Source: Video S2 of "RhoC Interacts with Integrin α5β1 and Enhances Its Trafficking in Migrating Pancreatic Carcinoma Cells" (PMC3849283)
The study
The authors express full-length or altered forms of the small GTPase RhoC in human pancreatic ductal adenocarcinoma cell lines, or knock RhoC down, and examine adhesion, migration, invasion and integrin handling.

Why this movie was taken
It is part of the basic description of how cells behave just after plating. It shows the nRhoC line: Capan1 cells, which have low endogenous RhoC, stably overexpressing full-length human RhoC tagged with V5 and Lumio at the N-terminus. Companion movies show parental Capan1 cells and the empty-vector line (nEV). Cells were plated on a fibronectin-coated surface and filmed at 37°C on an Axiovert 200M microscope. Single greyscale panel with no fluorescent marker; the image looks like transmitted light with relief contrast. The caption says the first two hours after plating, one image every 15 minutes, but the file has 33 frames, so the true interval is uncertain. No clock or scale bar is seen in the first and last frames.

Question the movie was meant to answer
How do the shape, attachment and position of these cells change, if at all, during the early period after plating on fibronectin?

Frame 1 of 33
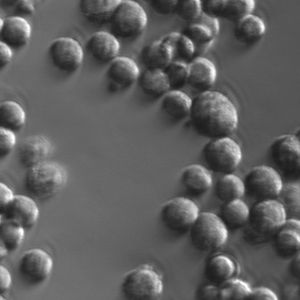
These Capan1 pancreatic carcinoma cells have just been returned to fibronectin and must rebuild their adhesion to a surface. In adherent cells generally, α5β1 and other integrins bind fibronectin, cluster and recruit talin, vinculin and actin. Rac- and Cdc42-driven actin assembly then pushes the margin outward, while Rho GTPases, acting through ROCK and formins, tension the actomyosin cortex and mature the adhesions. This line carries extra tagged RhoC, so the movie probes how cells with high RhoC attach, spread and move; the effect of RhoC itself can be judged only against the parental and nEV cells.

At this point the cells are still in the rounded, suspension-like state. Nearly all are smooth spheres with no lamella or protrusion flattened onto the substrate, as expected when cortical tension dominates and few adhesions resist it. A pair on the left is pale and granular with soft edges. Those two cells may sit at a different height, or they may be dead or dying cells that have lost the dense contents that give a live cell its relief; the parental movie also opens with a pale granular body of this kind. One cell near the lower edge has small bumps on its surface, possibly blebs. Many cells touch in chains and clumps, but a still image cannot separate cadherin-based adhesion from incomplete dissociation or chance settling. Nor does roundness rule out early integrin binding, since contrast here reports relief, not adhesions.

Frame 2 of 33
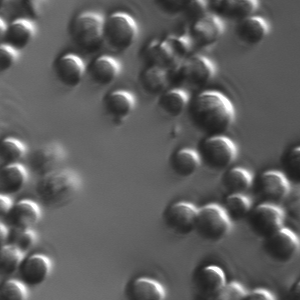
The cells are still not firmly anchored: they change position while keeping the spherical shape of tense, unspread cells. Neighbours move by different amounts and in different directions. Several cells in the upper group shift by up to about a cell diameter, while the largest cell hardly moves, so stage drift alone cannot explain it. With no lamella or protrusion visible to pull on the fibronectin, this is probably passive drifting or rolling in the medium rather than crawling. The largest cell may already be tethered by early integrin bonds, or simply wedged or heavier.

Some contacts also give way. A cell at the edge of the upper clump separates from it, carrying a small attached body, whereas the clump itself and a pair in the lower right stay together. The looser contacts were therefore probably chance touching, and the lasting ones could reflect cadherin adhesion or incomplete dissociation. Focus has changed, so the smaller-looking outlines and the loss of surface bumps cannot be read as contraction or bleb retraction.

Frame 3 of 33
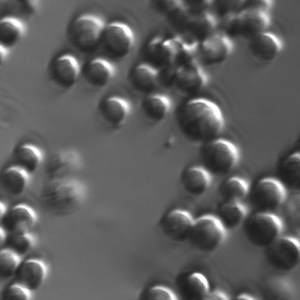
The cells still lack a hold on fibronectin strong enough to keep them in place, but several now hold on to each other while they move. The largest cell and the neighbour below it stay in contact as their axis tilts, and a smaller cell swings partway round that same neighbour without separating. A touching pair on the left pivots in the same way. This suggests that these cells roll or turn around weak, flexible contacts, perhaps early cadherin bonds, although crowding or residual clumping could do the same. Other contacts fail: the small cell beside the largest one drifts away.

Part of the displacement is shared across the field, so drift contributes, but the relative changes are real. The largest cell itself shifts against its neighbours, which weakens the earlier suggestion that it was tethered. No cell shows a lamella, so actin-driven spreading is not yet evident. The left-hand pale pair stays low in relief, whether from its height or because those cells are dying.

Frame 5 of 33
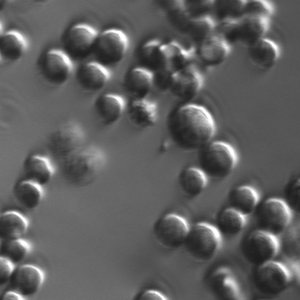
One cell's cortex has lost its even surface, while the rest of the population stays round and unspread. The small cell that had drifted away from the largest one was smooth; it becomes rough on part of its surface and then knobbly all over as it comes to rest under a clump cell. Such bumps are probably blebs, which form where actomyosin pressure pushes membrane off a weakened cortex. In other cells blebbing accompanies both early spreading and apoptosis, so its fate is open; a rougher face rolling into view is also possible.

The blurred pair on the left travels about a cell diameter and turns without separating, which supports the view that these cells are suspended and held to each other. Two small cells at lower right likewise pivot while staying together, and the group of four at upper left draws closer. With no lamella on any cell, flow or rolling explains this better than crawling, so firm adhesion to fibronectin is still not evident.

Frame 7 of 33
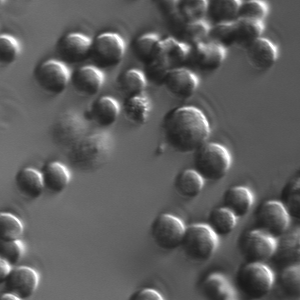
The population is beginning to divide into cells that hold their place and cells that still roll. The largest cell, its two neighbours below and the touching pair beneath them share almost the same small shift, as does a speck of material beside them. This is probably field drift over cells now resting steadily, perhaps through early integrin-fibronectin bonds, though simple settling would look alike. By contrast, the left-hand in-focus pair pivots from oblique to nearly side by side without separating, and the upper-left four pack slightly closer. Weak cell-cell contacts therefore still seem to act as hinges. No cell spreads a lamella.

The rough cell stays rough while moving sideways and back, and its bumps rearrange. This makes a rough face merely turning into view less likely and supports active blebbing, although apoptosis or injury remains possible. Its smooth neighbour shows a small round body at its side. The same cell carried such a body when it left the clump early on, so this is probably that attached fragment turned back into view as the cell rolls, rather than a new bleb.

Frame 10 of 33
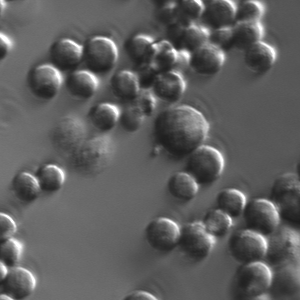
The population is now changing in cell shape as well as position, and not all of this looks like spreading. The persistently rough cell reorganises: its knobbly material becomes confined to a shrinking patch, while a smooth, low-contrast balloon bulges out beside it and enlarges. This fits one large bleb filling where membrane has lost its hold on the cortex. Such ballooning is common in dying cells, so injury or death now seems likelier than early spreading, though another cell drifting underneath is possible.

The largest cell widens progressively by roughly a fifth, while the neighbour below it keeps its size, so focus alone is unlikely to explain it. It may be flattening onto fibronectin as integrin adhesion begins to overcome cortical tension, or swelling; without a distinct lamella, the two cannot be separated.

In the lower group, two touching cells become bumpy, especially near their contact, suggesting that cortical blebbing is no longer limited to one cell. Most other cells remain smooth and round.

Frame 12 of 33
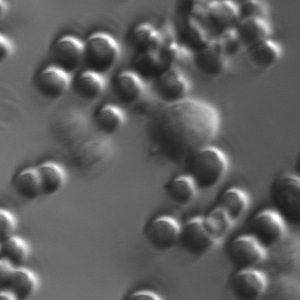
The largest cell is probably beginning to flatten onto fibronectin. It keeps widening, and its sharp rim becomes a broad, soft, low-contrast margin while its neighbours stay compact and steep-sided. That fits integrin adhesions holding a margin that actin assembly extends against cortical tension. The focal plane shifts in the current frame, so swelling or a change of height remains possible, but the widening began before that shift. The blurred left-hand pair stays in place as broad, low-relief bodies with fine granules just before the focus shift. Loss of relief without any widening margin fits dead or dying cells better than flattening ones, although a different height remains possible.

The rough cell's balloon does not persist. It is replaced by a small granular body, then a faint smudge beside the largest cell, consistent with collapse of an injured cell, though it could have slipped underneath.

In the lower group, one cell becomes ragged all over before looking smoother; the defocus prevents calling this bleb retraction. Most cells remain round.

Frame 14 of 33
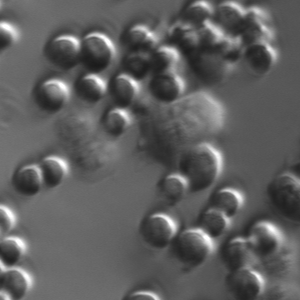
The largest cell now looks more clearly like it is spreading on fibronectin, and its neighbour below may be starting. The largest cell's outline turns from a dome into a broad, angular, low sheet with granular contents showing through, as expected when adhesions hold parts of the margin while actin pushes the rest outward. Simple swelling should keep it round, so that alternative weakens. The neighbour loses its circular outline and gains a shallower side against the largest cell. The blurred left-hand pair stays in place and shows more texture, and a faint smooth arc of membrane stands off from the lower of its two granular bodies. A granular core inside a loose membrane resembles a pale body in the parental movie and suggests dead or dying cells, not cells flattening by adhesion.

In the lower group, one cell turns ragged along its free edge and then becomes smooth and round again, keeping a small nub. This suggests reversible blebbing, with the cortex rebuilding under the membrane, so blebbing here need not mean death. Two cells to its right develop bumps and a narrow bridge at their contact.

Most cells remain round, and one in the upper-left group shifts away from the pair above it, so anchorage is still uneven.

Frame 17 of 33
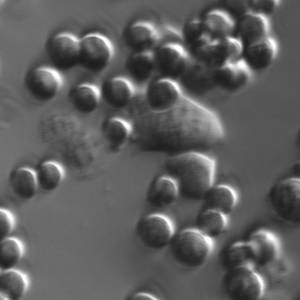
Two cells are now pulling against fixed points as well as flattening. The largest cell turns from a broad, soft-edged sheet into an angular one, with a long straight upper margin, a pointed corner and a nearly straight lower edge. Its lower part draws back, opening a gap from the neighbour below. It now spans about twice the width of the sphere it was at frame 7. Straight edges between corners are typical of actomyosin tension strung between adhesions, so integrin anchorage with Rho-ROCK contractility probably shapes it, though any RhoC contribution cannot be judged here. The neighbour follows, changing from a rounded dome to a corner-bearing polygon, which makes spreading more convincing than swelling. A round cell stays lodged over or in the sheet's upper margin.

Elsewhere, the small cell beside that neighbour throws out a cluster of knobs on its free side, then keeps only one or two lobes underneath. Blebbing therefore comes and goes in a cell whose smooth body stays intact, which argues against outright collapse. The upper clump stays knobbly while its cells rearrange. Most cells remain round, and two in the upper-left group shift in different directions, so spreading is still asynchronous.

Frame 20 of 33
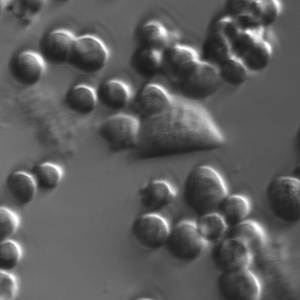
The largest cell tightens between its corners while its neighbour lets go, so early spreading here is reversible. The largest cell draws into a near-triangle: its right corner sharpens and its lower edge stays straight while lengthening toward the opposite corner. This fits actomyosin tension between integrin adhesions; faint streaks inside could be stress fibres or surface folds. The cell lodged at its upper margin loses its distinct round outline, perhaps flattening too.

The neighbour below narrows to a point, then becomes a smooth ovoid as the gap widens. Its upper attachments probably let go while cortical tension re-rounded it. A small cell beside the sheet instead broadens steadily into a low, angular shape, probably a new spreader.

The small cell beside the retracting neighbour separates from it and becomes knobbly again, consistent with blebbing. The pale granular pair on the left shifts by most of a cell diameter, and one round cell above it moves almost as far. Several other round cells stay within about a tenth of a cell diameter. Those cells are probably held to the surface without spreading, whereas the pale pair is not attached and may be dead.

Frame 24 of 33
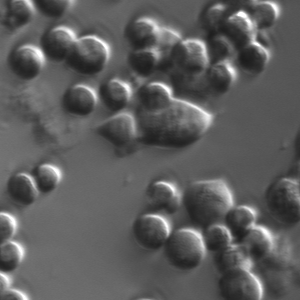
The spreading cells are cycling between gripping and letting go. The largest cell quickly loses its sharp right corner and long straight base, shrinking to a rounded sheet. It then forms a new corner higher on the same side, blunts it and points it again. This fits contractility pulling weak adhesions loose while actin assembly and fresh integrin binding make new ones. The neighbour below, which had re-rounded, first tapers toward the sheet, rounds off, then broadens into a flat-topped polygon, so its release was a setback rather than loss of viability.

The small cell beside the sheet draws out a pointed tip away from it and keeps it through this interval, probably around an adhesion that holds for now. The cell lodged on the sheet is distinctly round again, so its apparent flattening is not supported. The upper group contains two changing cells. A dome just above the sheet becomes low and faint, perhaps flattening or being covered. Farther up, between two round cells, another cell emerges as a widening body with a straightening upper edge, probably a further spreader.

The separated blebbing cell throws out two lobes, smooths, then keeps one side lobe. Most cells remain round.

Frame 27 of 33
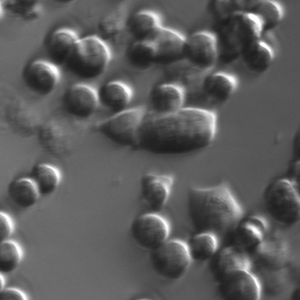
More cells now grip fibronectin and pull against it, so spreading is recruiting new members even as established margins keep remodelling. In the neighbour below the largest cell, the flat upper edge bows progressively inward between two sharpening corners, while its right side straightens toward a third. A concave edge between corners is what actomyosin tension should produce when adhesions hold the ends, making a merely swollen body unlikely.

In the upper group, the cell that emerged between two round neighbours becomes plainly angular, with long straight upper and lower edges, so it is probably spread between them. The separate faint dome just above the largest cell stays faint and partly covered, so its flattening is still unproven.

The separated blebbing cell loses its side lobe, extends a pale point on its free side, then broadens it into a two-cornered fan. The fan appears only in the current frame and resembles the lobes this cell made a few frames ago, so it may be either a brief attempt to spread or more blebs. In other cell types, including human prostate cancer cells, blebbing precedes attachment in cells that survive (PMC6414319).

The largest cell trades its single tip for a blunt, squared end, suggesting redistributed adhesions. The small cell beside it keeps its outer tip and lengthens along their contact. Most other cells remain round.

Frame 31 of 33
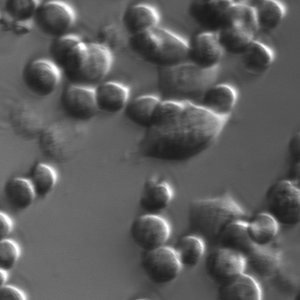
Spreading is now clearest where a cell lies thin, while other grips fail. The faint dome between the upper group and the largest cell resolves into a broad, very low, straight-sided sheet with a faint central body, perhaps its nucleus. It stood as a distinct dome at frame 20, so it has probably flattened on fibronectin rather than only been covered. The angular cell above it keeps its straight edges.

The largest cell first rounds off its squared end, then builds a new point on that side, drawn out beneath an adjoining round cell. It therefore keeps rebuilding adhesions and may also be pulling on that contact. The neighbour below becomes lower and keeps its upper corner, suggesting more durable anchorage.

The small cell beside the sheet holds the tip it has had since about frame 21 for one frame more, then quickly retracts to an ovoid, so even a longer-lived grip can fail. The formerly blebbing cell loses its fan and turns knobbly again, consistent with cortical tension overcoming weak adhesions or with blebbing throughout. At upper left, one round cell gains a flat upper edge, perhaps starting to spread. A larger cell above it loses its steep bright rim and becomes a soft, pale, granular dome while its neighbours stay sharp, which could be the start of flattening or loss of contents in a dying cell. Most others remain round.

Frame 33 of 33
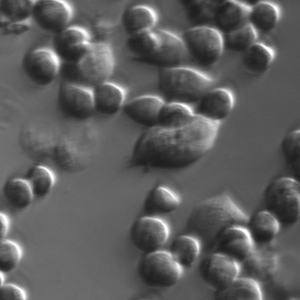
The spreading cells are still remodelling their grip as the movie ends, and no stable flat layer has formed. The largest cell blunts its upper point and shifts its bulk away from it, while the opposite lower corner advances to meet fine spiky material, either thin protrusions or stuck debris. This could be a short crawling step, with the front gripping as the rear pulls in. The very low sheet draws in its far upper corner and thickens toward a tapered tip while its other side stays straight, so contractility probably overcame only some adhesions.

The small cell beside the largest one points again toward its round neighbour, and the formerly blebbing cell smooths and gains a corner, so both earlier retractions were temporary. The lowest spreader keeps its apex but rounds another corner. The large upper-left cell grows paler and more granular, without forming corners, so it may be losing its contents rather than spreading. The pale pair drifts and turns together, as unattached and probably dead cells would.

Most cells remain round: attachment here is slow, uneven and reversible. In the parental and nEV companion movies, with the same number of frames, no cell forms a comparable angular sheet. That is consistent with RhoC favouring early spreading, but one field per line cannot establish it.

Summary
Capan1 cells with extra RhoC begin as tense spheres that must bind fibronectin before they can flatten. In adherent cells generally, integrin adhesions anchor the margin, actin assembly extends it, and Rho-driven actomyosin tension pulls against both. Times are best given as frames: 33 frames would cover two hours at about 3.75 minutes each, or eight hours at 15 minutes each.

In frames 1–5 the cells shifted and pivoted around one another without visible lamellae, probably passively. By frames 7–10 some held steadier positions, and the largest cell began to widen. It became a low, angular sheet by frames 14–17, about twice its original width, then lost and rebuilt corners through frame 33. The neighbour below it started to spread, re-rounded around frame 20, and was polygonal by frame 24 and low and broad at frame 33. Three more spread: a small cell beside the sheet (from frames 18–20), one between round cells in the upper group (from frames 21–26), and a dome above the largest cell that became a thin sheet (frames 20–31). Most cells remained round, some blebbed and later smoothed, and a few pale granular cells were probably dead. Spreading was slow, asynchronous and reversible.

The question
The movie answers this partly. Shape clearly changes in a minority: the largest cell goes from sphere (frames 1–5) to low sheet (14) to cornered, remodelling cell (17–33), and about four others follow (14–33). Most cells stay round. Position changes early through rolling, pivoting and drift (1–5). Later, several round cells stay within about a fifth of a cell diameter (17–24) while a few still move, with one possible short crawling step (31–33) but no sustained migration. Attachment is only inferred, from held positions and from straight or concave edges between corners (17, 24, 27), because adhesions are unlabelled. Some cells may therefore attach without spreading. Focus changes and the uncertain interval limit rates.

In the parental and nEV movies, also 33 frames long, cells stay round or become pale discs, and none forms an angular sheet. This is consistent with RhoC promoting early spreading, but with one field per line and few spreaders it remains a suggestion.

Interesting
First, blebbing need not mean death, but its link to spreading is weak here. The small cell that separated around frame 20 was knobbly, made a one-frame fan at 27 that could itself be blebs, was knobbly at 28–31 and gained a corner at 33. In other cell types, including human prostate cancer cells, blebbing precedes attachment (PMC6414319). Another cell was rough at frame 4, ballooned at 9–10 and faded to a smudge by 12, so both fates probably occur. Image membrane and myosin with a death marker, and inhibit ROCK.

Second, corners repeatedly form and fail in the largest cell and its neighbours (frames 17–33). Contractility may outpace adhesion maturation, or integrins may turn over quickly. In endothelial cells, pulses of Rho activity accompany edge retractions (PMC11378911); extra RhoC could feed such pulses, which is a guess. The cycling is fairly certain, its cause is not. Follow labelled paxillin and α5 integrin with a Rho activity sensor while varying RhoC and fibronectin density.

Third, the largest cell spreads first, whereas several smaller cells, including the in-focus left-hand pair, stay round to frame 33. Size, ploidy, RhoC level or integrin level could set readiness. With one such cell, confidence is low; measure size, DNA content, V5 signal and surface α5β1 against spreading time in many cells.

Loss of relief alone is a poor sign of spreading: the left-hand pale pair is granular, with loose membrane at 14–17, and keeps drifting. One nEV cell fades into a pale round disc by frame 17, either a dying cell or an evenly flattened one. A viability dye would separate these from true spreaders.

